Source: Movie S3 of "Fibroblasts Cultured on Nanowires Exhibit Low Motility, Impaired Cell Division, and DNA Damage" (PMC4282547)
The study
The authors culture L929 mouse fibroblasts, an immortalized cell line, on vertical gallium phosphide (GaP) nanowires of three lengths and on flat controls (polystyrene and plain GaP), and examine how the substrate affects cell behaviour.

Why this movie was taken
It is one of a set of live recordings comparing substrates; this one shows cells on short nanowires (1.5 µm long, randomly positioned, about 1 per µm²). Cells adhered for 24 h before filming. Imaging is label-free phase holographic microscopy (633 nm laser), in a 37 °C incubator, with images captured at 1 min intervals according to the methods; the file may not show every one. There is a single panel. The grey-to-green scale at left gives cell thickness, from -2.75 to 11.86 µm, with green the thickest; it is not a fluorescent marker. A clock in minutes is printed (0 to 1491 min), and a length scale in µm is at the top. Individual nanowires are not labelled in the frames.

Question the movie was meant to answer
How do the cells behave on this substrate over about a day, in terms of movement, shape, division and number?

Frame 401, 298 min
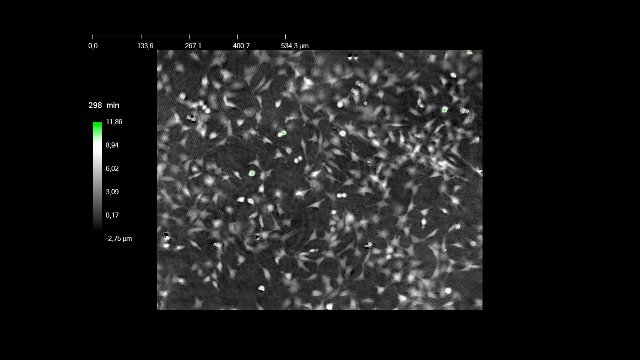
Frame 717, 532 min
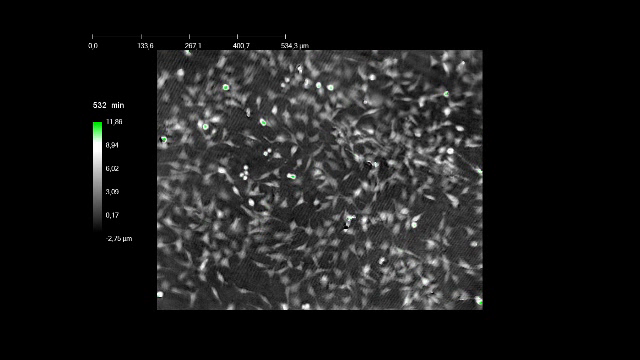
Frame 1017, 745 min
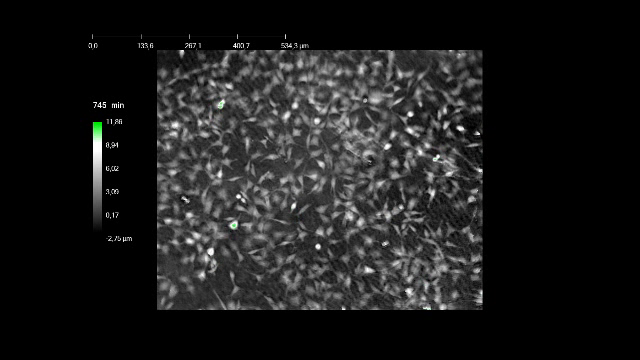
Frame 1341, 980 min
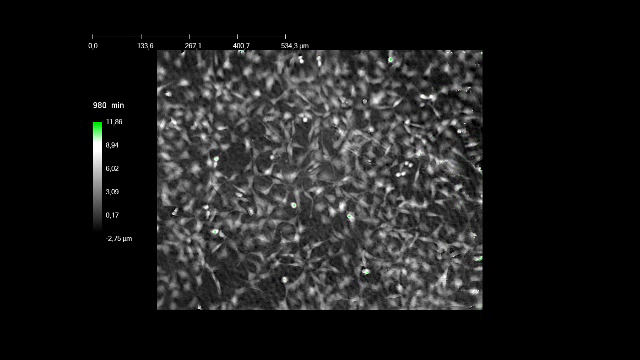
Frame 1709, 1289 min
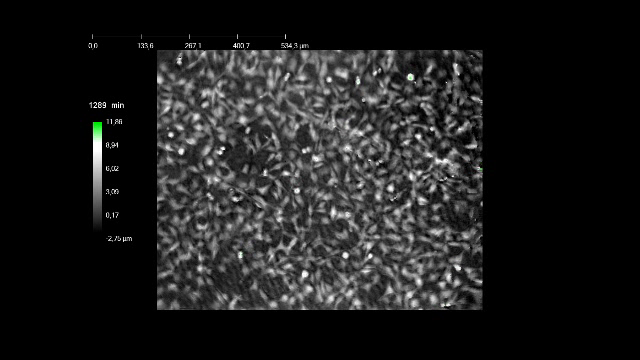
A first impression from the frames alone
A broad, almost stationary cell thickens for hours, rounds for over an hour, then appears to re-flatten as one body. Frames: the kymograph crosses this cell. A wide, nearly level band appears by about frame 500-600 and slowly thickens. It reaches the top of the thickness scale at about frames 1170-1275 (about 855-930 min), then becomes a broad, lower band again at the same place. Close-ups show a large smooth body at 853 min, an irregular saturated one at 889, a compact oval at 928, and a broad diffuse one at 974-980. No lasting pair of daughters is evident. Inference: a polyploid or multinucleate cell may have entered mitosis and left it undivided (slippage or failed cytokinesis). That would show live how multinucleate cells arise on wires. It could instead be a long contraction, overlapping cells, or a division with daughters that overlap.

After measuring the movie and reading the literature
A giant fibroblast's multi-way division seems to fail
On short nanowires, a fibroblast several times the usual size rounds up, bulges into several lobes as if dividing more than two ways, and then briefly looks like one body again, but whether it stays undivided is unsettled and one cell on ordinary plastic seems to do the same.

No DNA, spindle or membrane marker exists here, so mitosis, ploidy and multipolarity are inferred, and the one test the movie allows is split. Site volume does not halve, but it could include daughters that stayed. The thick main body does shrink by half or more, though flattening alone could do that.

What is seen is unusual. Beside the small fixed disc, a broad dim body brightens for hours, then rounds within about 16 min (834 to 850 min), and stays saturated or lobed until about 920 min. It is the largest compact bright body detected in the movie: 598 um2 above 5 um, against a median of 138.

The first reader missed the key stage. At frames 1213-1249 the round body bulges into three or four lobes around a centre where phase unwrapping fails. The valley between one lobe and the main body reaches 5.0 um, then fills to a single peak at 1281-1313. This looks more like furrows that started and regressed than slippage without furrows. But the lobe re-emerges, and a groove isolates it at 1433-1441 before a neighbour covers it. Lasting re-flattening as one body is therefore not established.

A second cell in the same movie rounds at 736 min and is one triangular cell again by 831 min. Its lobes are visible only by eye: the two-peak test found none. Two bodies lie there hours later. So 2 of 4 large sites inspected in S3 show rounding, apparent lobing and return to one body, and neither is free of a later second body. The other two were an unequal division and an unresolved edge cell.

The wires cannot be blamed from this. On polystyrene, 1 of 3 large cells inspected rounds, becomes lobed and respreads broadly, although cut by the field edge. The other two split, one giving valleys of 4.6-5.8 um in the same measure. Table S1 shows no excess of multinuclear cells on short wires over plain GaP.

The paper describes this sequence on long wires, and less on medium. It says short-wire and planar GaP cells divide as on polystyrene. What is left as new is a few candidate exceptions. Similar multipolar division with re-fusion is filmed in chrysotile-treated cells, and acytokinetic division in sarcoma cells.

My reading, at 65%, is a failed or incomplete multipolar division of an oversized cell; a completed unequal division with touching daughters is the main rival at 27%. Failure rates per mitosis were not counted.

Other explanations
1) Completed unequal or multipolar division with daughters left touching and overlapping: 27%. For: lobe re-emerges (2.2-2.3 um), groove at 1433-1441, main thick body down by half or more. Against: one peak at 1281, 1297 and 1313; but flat contact between daughters could also hide the valley.
2) Mitotic slippage with no furrow: 4%. Against: lobes at 1213-1257. The null two-peak test in the second S3 cell would fit slippage there.
3) Contraction, blebbing or a dying cell: 3%. Against: round, lobed, respread sequence, and a body persists for hours.
4) Overlapping cells: 1% for the rounding (one smooth body at 1165-1205); likely to contribute to the slow early thickening.
5) Phase artefact alone: under 1%; the black core at 1229-1245 is one, the round body is not.

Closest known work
Nearest: PMC4282547 (source, opened): same cells, instrument and sequence, on long wires. Left as new: candidate instances on short wires and polystyrene, which the paper describes as dividing normally.
PMC4891019 (opened at keyword passages): chrysotile-treated cells; multipolar division into 2-4 daughters often followed by fusion. Same form, different cells and stimulus.
PMC2669054 (opened at keyword passages): myxofibrosarcoma lines; most multinucleate cells arise by acytokinetic division, without fibres.
PMC6721694 (opened at keyword passages): heat-stressed cancer cells; polyploid cells from failed cytokinesis favour multipolar division.
PMC13325660, PMC2719800, PMC3208627, PMC2289843: abstract openings only; multipolar mitosis in cancer or tetraploid cells.

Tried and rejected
One cell continuously growing: not secure, neighbours share the aperture. The late spindle at upper right as a daughter: untraceable, since a cell already above the site slides into place at 1445-1477. S3 (197,172), frames 1525-1661: unequal two-body division, not failure. S3 (166,84): at the field edge, ends in phase failure, unresolved. Polystyrene (408,74) and (279,149): split into at least two bodies. Plain GaP: the scale saturates at 5.25 um, no full sequence seen. Two-peak test on cell 2: null even in lobed-looking frames, so no support for lobes there. Rate per substrate was not counted.

